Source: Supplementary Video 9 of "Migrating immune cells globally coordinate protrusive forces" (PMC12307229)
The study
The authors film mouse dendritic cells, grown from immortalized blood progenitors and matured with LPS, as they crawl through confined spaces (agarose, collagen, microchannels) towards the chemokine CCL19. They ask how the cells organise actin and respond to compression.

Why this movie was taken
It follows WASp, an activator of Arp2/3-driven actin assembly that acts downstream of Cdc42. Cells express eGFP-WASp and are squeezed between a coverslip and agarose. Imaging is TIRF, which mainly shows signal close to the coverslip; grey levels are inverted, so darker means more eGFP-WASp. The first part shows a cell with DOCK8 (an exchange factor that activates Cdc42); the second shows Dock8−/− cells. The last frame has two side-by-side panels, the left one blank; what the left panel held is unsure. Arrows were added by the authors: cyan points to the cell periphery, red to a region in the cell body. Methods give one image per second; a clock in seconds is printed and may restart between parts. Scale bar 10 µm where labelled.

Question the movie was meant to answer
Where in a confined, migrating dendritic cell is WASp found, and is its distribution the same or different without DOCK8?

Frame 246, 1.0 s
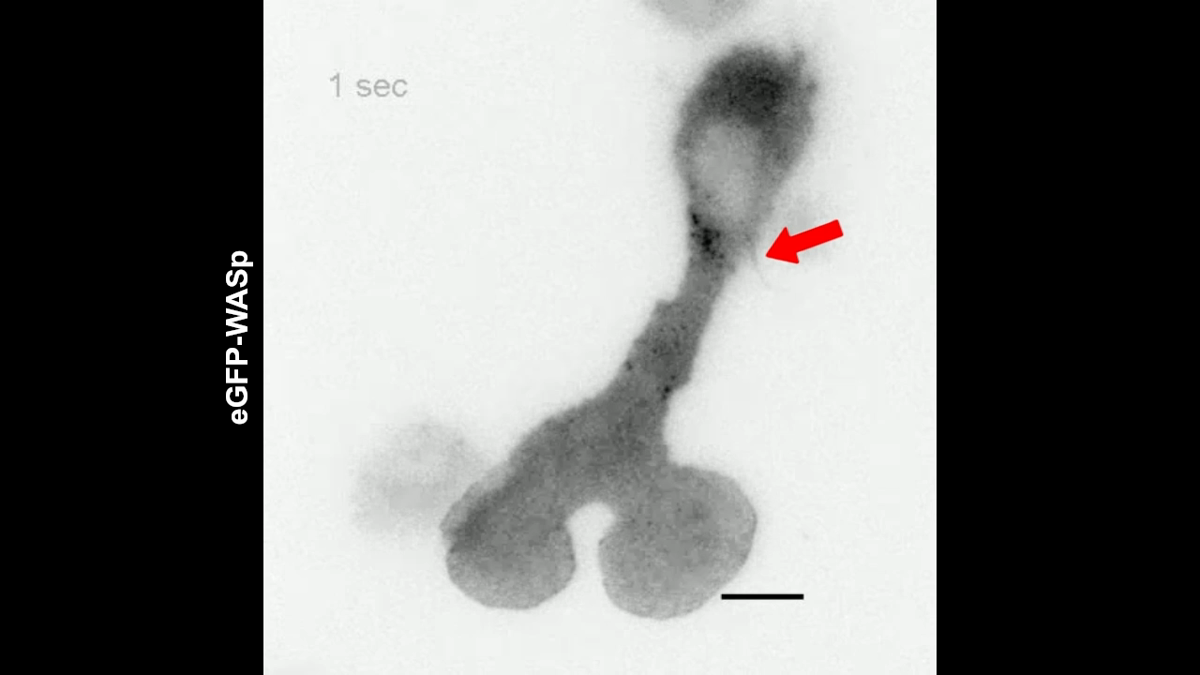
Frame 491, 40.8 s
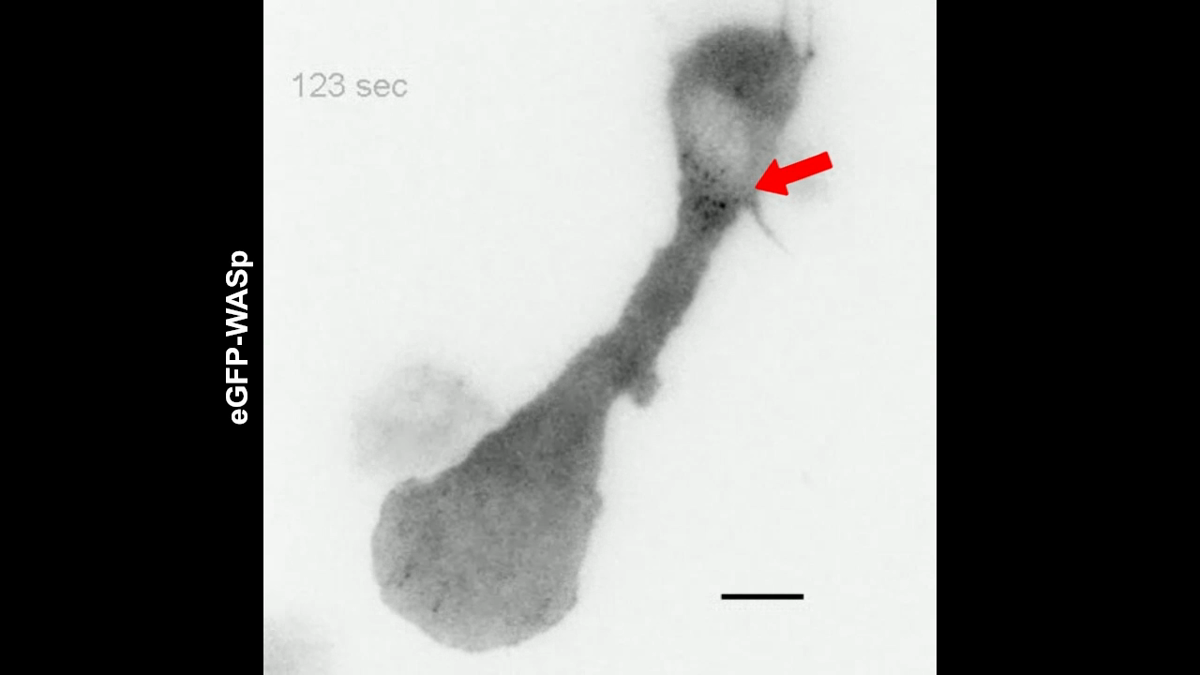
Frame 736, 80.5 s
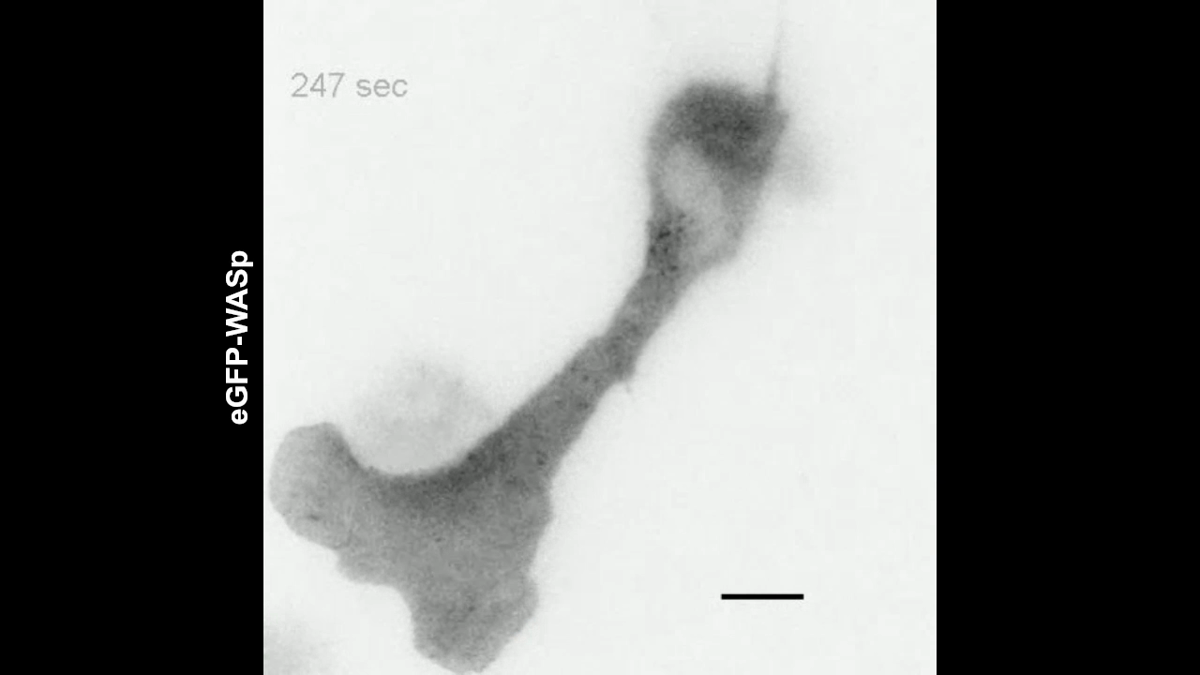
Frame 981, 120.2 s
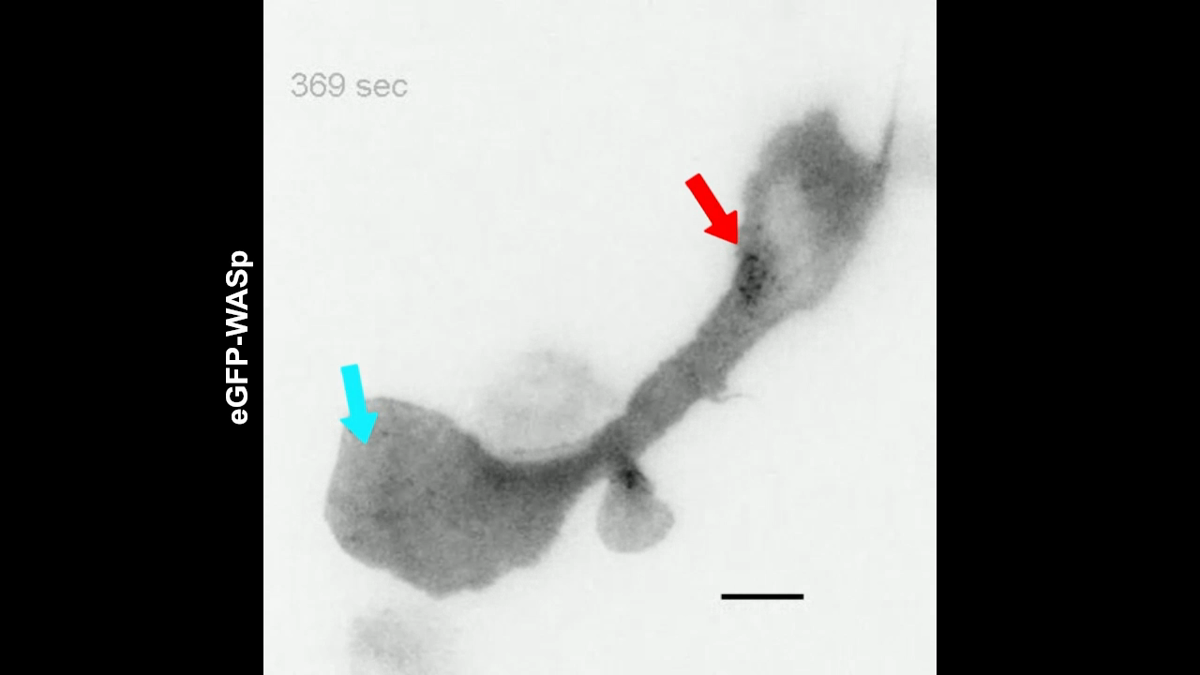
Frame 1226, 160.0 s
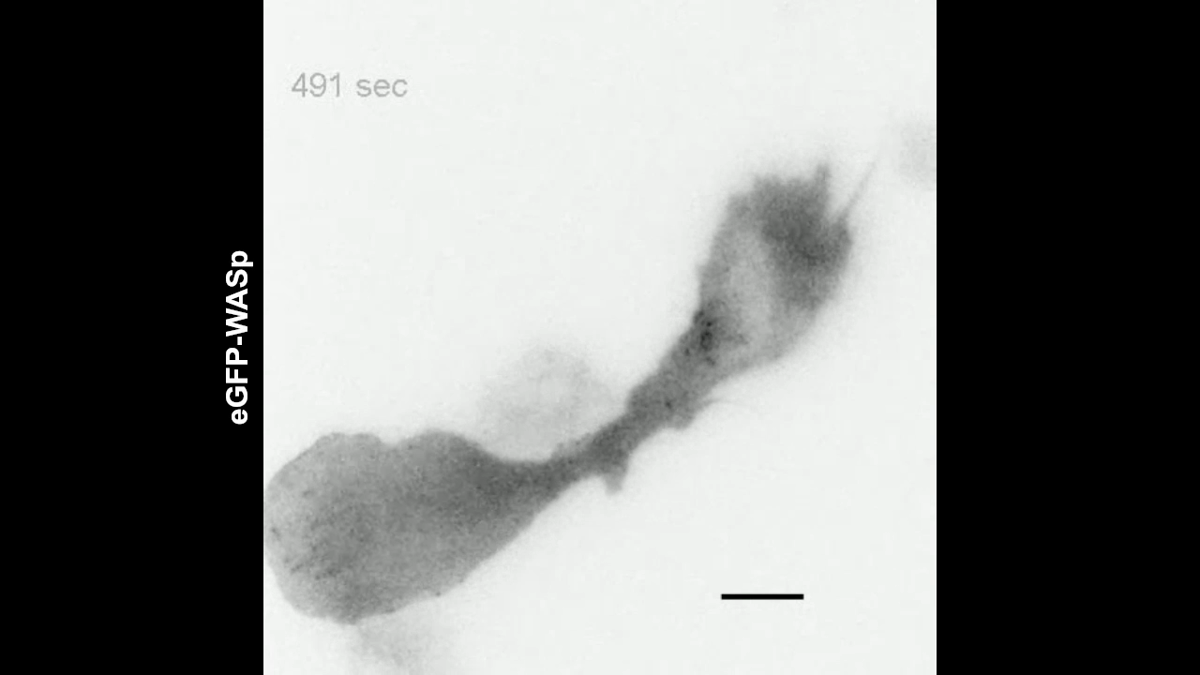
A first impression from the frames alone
The central WASp pool may be fullest while the cell holds rival fronts and thin once one front is left. Seen: the cluster has distinct puncta while two lobes compete (1-57 s), pales around 140-165 s when a single broad front is left, regains puncta by about 190 s as the front splits, stays dense through the second contest and the regrown side lobe (about 281-449 s), then thins as the last stub is absorbed (about 477-599 s). The notes suggest local compression as the driver and do not link the pool to branching. Inference: the pool may respond to tension, pressure or nuclear positioning imposed by competing fronts, or active Cdc42/WASp may be shared between sites. This is one cell with only about two cycles, so slow drift could produce the match.

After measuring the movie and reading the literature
WASp cluster fades with focus, not lobe number
In the one cell that could be tested, the WASp dots ahead of the pale nuclear zone do brighten and fade, but all three of their largest fades came with a softer picture or a stage move, and only one of three changes in lobe number went the way the idea predicts.

First, what could not be tested: the paper's movies hold one DOCK8-containing WASp cell, so the proposed link between lobes and the WASp cluster has n=1, and no focus height was recorded. The test that could be run, within stretches where the stage stood still, came out against the link.

A dendritic cell squeezed under agarose carries WASp dots ahead of a pale zone presumed to be its nucleus. The first reader saw the dots strong with rival fronts and weak with one. The rises and falls are in the pixels: high for 80 s, halved by 140-160 s, partly recovered near 235 and 300 s, lower again after 317 and 510 s. Raw correlation with lobe number is 0.42-0.49.

That match does not hold up. Of three changes in lobe number, one went as predicted, and it straddles a stage move; one went the opposite way; one left no lasting change. In 0 of 4 testable still segments did the cluster clearly follow lobe number. The number of dots does not follow it either.

Focus does better. In 3 of 3 of the largest fades the neck and rear of the cell softened together with the dots, and 2 of 3 coincide with stage moves. The pale phase begins as a nearly single step at 131-133 s: dots to 0.56, rear texture to 0.84. Within 5 of 5 still segments the dots follow edge sharpness.

Focus is not the whole story. Artificial blur explains at most about two thirds of each fade. Across the whole film the dots do not follow rear sharpness, and the fall at 85-93 s shows no softening. A weak lobe link survives correction (0.36-0.42, p about 0.05), shrinking to 0.20 when the two strongest periods are left out. Lifting of the cell body could fill the gap, but this is untested.

Retraction of the front relates more strongly to the dots (0.52 after correction), yet only 2 of 5 segments are clearly positive. The source paper already reports that relation for actin (Fig. 4g-i, Extended Data Fig. 4). Its Fig. 3 and Extended Data Fig. 3 show no WASp time course.

Actin proxies in six other cells have mixed signs, 1 of 6 clearly positive. In the paper, DOCK8-null cells branch yet lack the actin pool.

Verdict: fluctuation confirmed in one cell; the lobe-number reading is not supported; focus and stage effects are the likeliest main cause, with part of the change unexplained.

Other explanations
1. Retraction of the front raises central WASp, as the source reports for actin (about 15%). For: rho 0.55 raw and 0.52 after time and focus on the 258 measured frames; still 0.48 without the two large bouts. Against: within still segments rho is 0.38, 0.42, 0.12, -0.04, -0.36, so only 2 of 5 are clearly positive; no clear lag. Retraction itself is not focus-independent.

2. Lobe number drives the pool (about 5%). For: raw rho 0.42-0.49, partial 0.36-0.42. Against: 1 of 3 transitions, 0 of 4 segments, no link for puncta count. One little-branched Tln1-/- cell kept a dense actin pool for the film.

3. Local compression or organelle/nuclear position (about 15% as main cause; may add to the residual). For: the paper's evidence that compression triggers the pool. Against: no height or force readout here, so untested.

4. Drift or bleaching alone (included in the best explanation; about 10% as sole cause). For: time rho -0.70. Against: recoveries at 160-235 and 260-310 s.

5. Arrow overlay: unlikely as main cause; masked, but it removes up to about a tenth of the window at 321-379 s.

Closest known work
Nearest: PMC12307229 (source; opened). Same: lobe splitting or retraction linked to the central pool in confined DCs. Differs: actin, many cells, minutes, retraction rather than lobe count. Left as new: only the possibility that WASp follows the same exchange, not established here.
PMC7265309 (opened by passages). Same: competing DC protrusions in mazes and path-choice devices, losers retracted through microtubules, Lfc and myosin. Differs: no central WASp pool in the passages read.
PMC12889812 (preprint, opened by passages). Same: confinement-induced central actin through Cdc42/WASP, zebrafish neutrophils. Differs: no lobe-number link in the passages read.
Gaertner et al., Dev Cell 2022: not opened, not found in the open search; known only from citations.

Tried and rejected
Automatic lobe count misses lobes that touch at 21-45 s and flickers at 293-335 s, so hand-coded counts were added. Counting the residual stub as a lobe raises the raw link to 0.62 and gives puncta count 0.34 and pool/front 0.36, but 0.30 (p 0.16) after time and focus; that coding is the most favourable to the claim. Phase correlation failed on the library version and was replaced; only shifts above 7 px count as stage moves. A first retraction test interpolated across stage moves; redone on measured frames only. Solidity in other movies is rough: GFP-actin outline touches a panel border at first, the LifeAct cell enters from the edge, the PEG-right mask is cut by the arrow. Video 4 viewed, not measured. Circular-shift p values are optimistic with so few cycles. Not runnable here: more WASp cells, a nuclear stain, z-position, imposed branching in Y-channels.

